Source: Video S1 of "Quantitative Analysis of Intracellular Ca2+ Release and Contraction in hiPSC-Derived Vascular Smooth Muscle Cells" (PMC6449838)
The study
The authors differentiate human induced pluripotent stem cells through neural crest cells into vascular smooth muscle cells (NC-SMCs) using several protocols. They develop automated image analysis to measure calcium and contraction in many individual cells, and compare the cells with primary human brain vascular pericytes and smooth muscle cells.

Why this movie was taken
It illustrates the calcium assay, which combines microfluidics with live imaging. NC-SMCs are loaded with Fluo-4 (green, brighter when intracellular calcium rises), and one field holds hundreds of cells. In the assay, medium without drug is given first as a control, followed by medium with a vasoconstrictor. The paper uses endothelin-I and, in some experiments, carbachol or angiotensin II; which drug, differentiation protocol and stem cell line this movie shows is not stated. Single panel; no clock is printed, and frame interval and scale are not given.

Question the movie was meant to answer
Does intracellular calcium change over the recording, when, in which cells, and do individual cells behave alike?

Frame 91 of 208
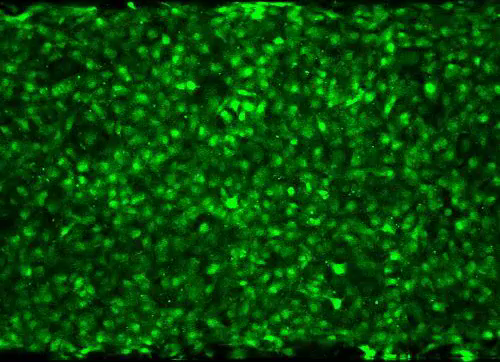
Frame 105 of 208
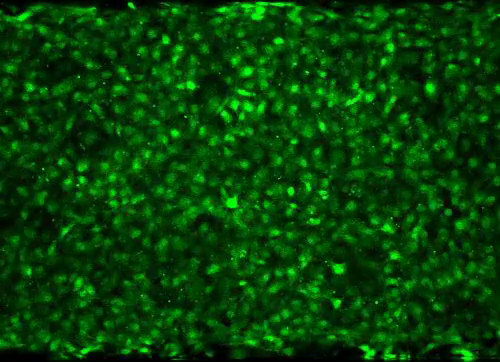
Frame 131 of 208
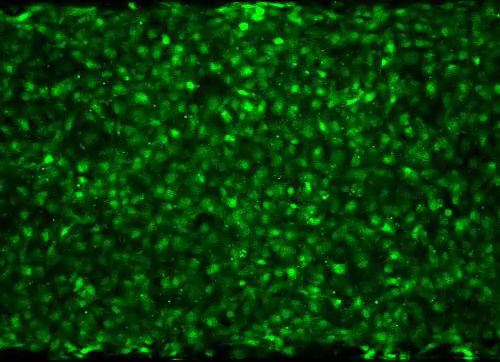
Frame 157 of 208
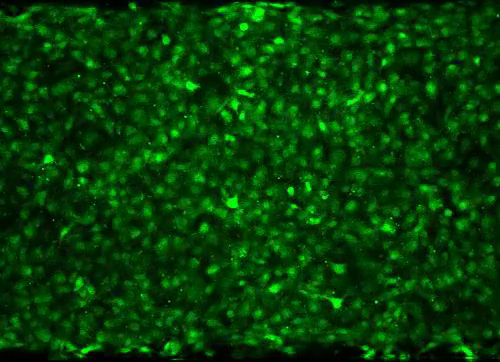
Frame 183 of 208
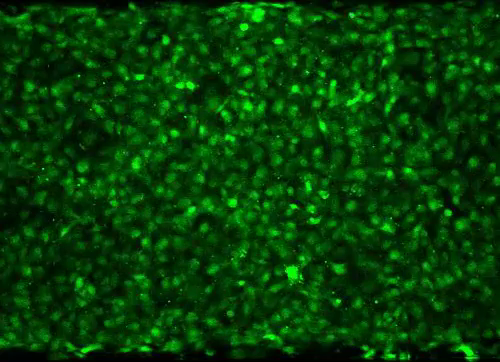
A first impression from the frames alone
A single cell becomes a regular calcium oscillator after the shared response. The notes record five pulses in this cell, about 14-19 frames apart, with the last one weaker. The cell took part in the main response, and its neighbors do not follow its pulses. Repeats at a roughly constant spacing argue against chance flickers. Cycles of IP3-driven release and store refilling are known in arterial smooth muscle and are the likely cause. The weakening last pulse could mean waning IP3 or poorer refilling. Oscillation in these cells is not mentioned in the background and would be lost in a population average or a peak-only readout.

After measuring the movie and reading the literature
Muscle cells keep pulsing calcium after drug
After the shared calcium surge, one cell flashes five more times at fairly even intervals; about half of the measured cells also pulse at least twice more, though few as often, and the paper itself reports and plots these secondary peaks.

No movie here has a blocker, washout or no-drug run, so the cause of the pulses cannot be tested; what follows is what can be seen.

These cells answer the stimulus with one large, nearly simultaneous rise in calcium. One cell near the left end, at 27,232, shares that rise, decays, then pulses at frames 99, 118, 132, 151 and 170. The first reader described it correctly. The brightening stays within 2 pixels, is cell-sized, is unclipped, and there is no drift.

It is not alone, but it is not typical. Of 716 measured spots, 353 pulse at least twice after the response at a low threshold, 220 at a middle one and 128 at a high one; 22, 5 and 1 respectively pulse five or more times. Before the drug only 3 pulse at all. These counts exclude frames where compression refreshes make false peaks; my first counts did not and were too high.

Regularity is the weak part. Random times give so even a train with P between 0.003 and 0.034, depending on the dead time assumed, before correcting for having picked this cell. Field-wide, even trains are commoner than random times predict (9 of 64 against 0.75-3.5 expected), but a dead time set from each cell's shortest interval predicts 18. That null is generous, yet it means that no clock is shown. Spikes with a recovery time are known in other cells.

Independence also needs care. Near neighbours follow the cell very weakly (mean r 0.08, P=0.025). A cell about 280 pixels away, at 232,41, happens to match all five pulses (r=0.77); since 309 of 716 spots have a distant partner that good, this is best read as chance.

The best reading is repeated calcium release after the agonist, on largely separate schedules. IP3 release with store refilling is likely from established knowledge and related vessels but untested. Why the pulses weaken is undetermined; a rising trough shrinks their prominence.

The source paper already reports this. It separates a main peak from recurrent secondary peaks, counts events per cell and measures their kinetics across protocols, lines and agonists. Figure S2B plots a cell with three spaced, slightly declining secondary peaks. So the behaviour was not lost to averaging. Interval regularity and synchrony are not analysed in the parts I read, a small gap. The other movie shows contraction only.

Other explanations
1. Random spiking with a dead time, selected because it looks regular: not excluded. About 0.5 for the timing; compatible with the main explanation.
2. Passing or out-of-focus material: excluded for this cell by fixed position and cell-sized area. A bright object at 46,26 present for about 5 frames, 111-115, shows it occurs elsewhere. <0.02.
3. Compression artefact: affects population counts at frames 120 and 139, and whole-frame steps occur at 30/31, 90/91 and 119-121. It does not fall on the five focal peaks. <0.03 for the focal cell.
4. Coupling or a shared drive: near-neighbour mean r 0.08 (shift P=0.025) and the time-matched cell at 232,41 speak weakly for it; field-wide mean r is 0.07 at 20-30 px and 0.06 beyond 100 px, with higher values below 20 px where spots optically overlap, which speaks against local coupling. About 0.1.
5. Voltage-driven entry, or flow: untested. Methods give steady low flow after the first 20 s, which argues against flow timing. About 0.2.

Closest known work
Nearest: PMC6449838, the source paper (opened): same assay and cell type; reports, counts and plots recurrent secondary peaks per cell. What is left as new is only the spacing of pulses in individual cells, and my tests do not show a clock.
PMC4655834 (opened, abstract passages read): vasopressin-evoked, IP3-receptor-linked oscillations in myocytes and pericytes of ureteric microvessels in situ, persisting without external calcium; other agonist, intact tissue.
PMC2917103 (opened, passages read): calcium spike intervals vary from irregular to fast and regular, with a recovery time; astrocytes and model, not vascular muscle.
PMC4133161 and PMC1459146 (not opened; search openings only): calcium oscillations in airway smooth muscle.

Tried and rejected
Cell at 48,158 (brightest in the variability map): appears abruptly at frame 114 and stays bright for tens of frames, so not the described cell. Cell at 46,26: transient material. Strict periodicity: not supported once each cell's shortest interval is allowed for. First population counts replaced after finding peaks bunched at codec frames. The 10-frame population null at prominence 12 failed numerically and is not used. My first version swapped x and y for three comparison cells and gave the pulse position spread as 1.6 px; both are corrected. Video S2 cannot serve as a calcium control.

